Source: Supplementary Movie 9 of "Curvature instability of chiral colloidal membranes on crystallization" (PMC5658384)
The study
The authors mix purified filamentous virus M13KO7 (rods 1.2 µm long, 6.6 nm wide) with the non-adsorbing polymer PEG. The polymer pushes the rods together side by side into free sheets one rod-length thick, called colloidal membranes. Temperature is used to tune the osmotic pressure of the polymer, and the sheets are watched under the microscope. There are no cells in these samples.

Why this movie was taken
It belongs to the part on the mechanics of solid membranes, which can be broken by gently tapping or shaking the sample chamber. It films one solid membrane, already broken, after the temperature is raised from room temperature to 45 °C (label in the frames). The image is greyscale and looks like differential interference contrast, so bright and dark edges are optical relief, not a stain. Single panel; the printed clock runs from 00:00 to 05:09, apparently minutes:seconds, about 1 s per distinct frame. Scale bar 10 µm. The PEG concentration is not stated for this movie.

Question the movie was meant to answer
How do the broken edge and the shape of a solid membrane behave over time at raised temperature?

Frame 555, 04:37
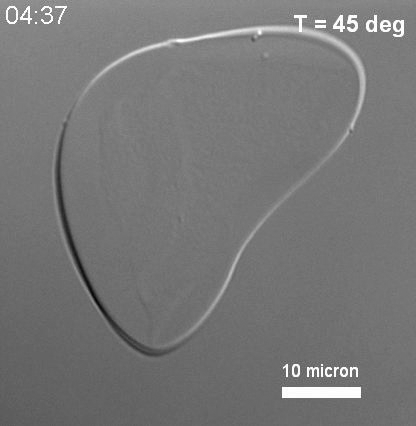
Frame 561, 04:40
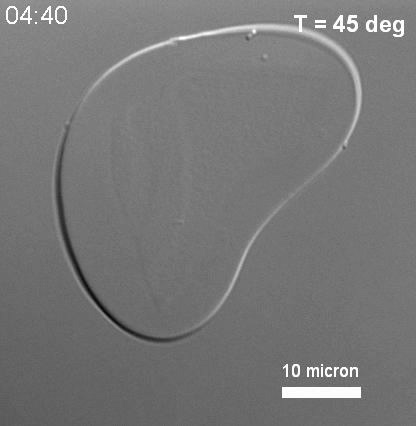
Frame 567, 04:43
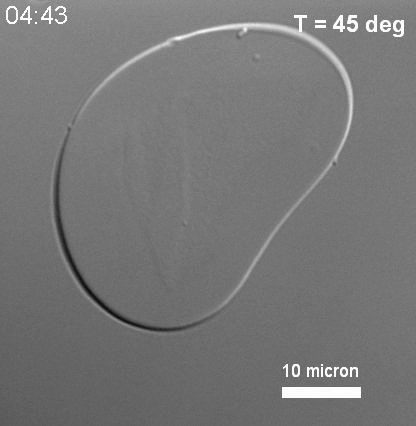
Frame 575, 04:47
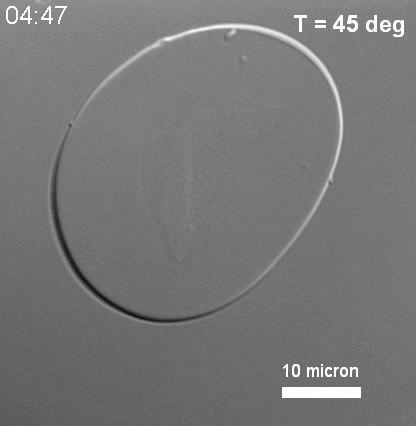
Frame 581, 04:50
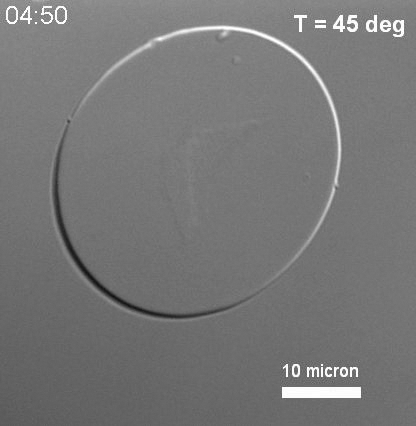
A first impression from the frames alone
A straight relief line appears inside the grainy core, ends near a pre-existing speck and marks where the last solid survives. Frames: besides the outer V-shaped relief, a nearly straight line about 10-14 µm long is visible by 04:37. Its lower end lies at or beside the deep speck at 04:37-04:43. Grain is present on both sides of it at 04:40, so it is not simply the outer melting front. The outer border closes toward it, a second arm toward the lobe is clear at 04:50, and a short piece remains at 04:53. Inference: it could be a wrinkle, grain boundary or dislocation row in the solid, possibly pinned by the speck. It may also be where fronts from opposite edges meet, since the arms point toward two wedge corners as a medial axis would. Its appearance before the fronts seem to meet favours a structure within the core. A defect would usually be expected to melt early, so survival there would be unusual.

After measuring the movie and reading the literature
Some faint ridges sharpen inside a melting sheet
As a broken solid sheet of rod-like viruses melts inward, one faint straight ridge inside the remaining solid sharpens about threefold before vanishing, and a few ridges do the same in the paper's other melting movie while others fade.

Three needed tests are missing. Nothing here measures height or lattice orientation; my tracking of the melting border failed; and the medial axis of the shrinking core could not be obtained. What follows is what is seen, in two melting sheets.

Solid colloidal membranes are crystals one rod thick. The source paper shows that a growing chiral crystal throws up ridges, and that most anneal once the crystal reaches the sheet's edge. This movie runs the transition backwards: a broken solid sheet is heated, melts from its rim and becomes a round fluid disc.

The reported line is real. A straight relief line 9-12 um long lies inside the shrinking core with solid grain on both sides until about frame 573, so it is not the opposite border. It stays nearly fixed while the left border sweeps towards it, and lies about 3.7 um from the nearby arm of the sheet's medial axis.

It does not suddenly appear at 04:37. A weak band at the same place is visible earlier, which points to a ridge already present before the fronts arrive. Whether it strengthens before frame 545 is unclear: one measure rises, another falls from 1.09 to 0.79. After 545 both rise, the second to 2.83.

Movie 2, melting an intact sheet, repeats the sharpening but not for every band. Of six bands tracked, two clearly sharpen, one is uncertain, one hardly changes and two fade. Overall relief in the central region rises from 0.83 to 2.72 there and from 0.48 to 0.88 here before falling to background. In both movies the sharpening bands stay flat or dip until the solid leaves the edge, then rise. That fits edge release, but it is a correlation in two sheets. Relief in a non-melting solid did not rise, a weak control.

The other claims are weaker. The bright segment ends within about 1 um of a speck, but a faint continuation passes it, and by eye neither of two specks in Movie 2 marks a ridge end. The last solid lies on the line here, yet in Movie 2 the last blob shows no resolved ridge. Front geometry may suffice.

The paper's text reports ridges on growth, Movie 2 for reversibility and Movie 9 for healing the broken edge. Grain boundaries elsewhere can survive to melting. What remains new is modest: in two of two melting movies, some ridges sharpen again inside the shrinking solid. Height and lattice imaging, and melting of near-achiral sheets, would test the cause.

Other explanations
1. Far border of the shrinking core: rejected to about frame 573 (grain both sides, nearly stationary). After 583 line and border cannot be separated. 5% for the whole feature.
2. Meeting line of fronts: does not explain a trace that precedes the meeting and lies 3.7 um from the outline's medial axis. It may well explain why the last solid is there: about 65% for that part alone, since the core's own axis is untested.
3. Lattice-mismatch domain wall, as trapped in Movie 5: about 25%, overlapping with the best explanation and not separable without lattice imaging.
4. Pinning by the speck: about 20% causal. One line end, chosen after the fact; a faint continuation passes it; 0 of 2 specks in Movie 2 show it by eye.
5. Focus, display or repeated-frame artefact: under 3%; no repeats, background flat, signal ends with the solid.
6. A defect that resists melting: about 5%; no slowing seen by eye, and in Movie 2 the last blob shows no resolved ridge.

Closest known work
Nearest, opened: PMC5658384 (the source). Same material and same kind of ridge and wall, explained by chirality and edge contact, but described while the solid grows. Left as new: that some ridges sharpen again during melting, seen in its own two melting movies.
PMC8948282 (opened, passages): grain boundaries in bulk colloidal crystals keep their structure up to melting and can be superheated; triple junctions premelt. So a surviving wall would not be extraordinary. Differs: bulk spheres, no buckling.
Not opened, search openings only: PMC7713140 (grain-boundary premelting model); PMC11043355 (2D crystals in fluid vesicle membranes, strain relaxed by shape).

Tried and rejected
Core segmentation by texture energy was unreliable and not used. First alignment script errored (rerun as 18). Unaligned averages did not resolve the line before frame 535; wide line search before 545 was dominated by grain. Steady strengthening before 545 was claimed earlier and is withdrawn: peak tracking gives 1.09 to 0.79. 'All ridges sharpen' withdrawn: counts are mixed. Border-speed test failed. Far-border and outline-medial-axis origins rejected; resistance to melting not supported.

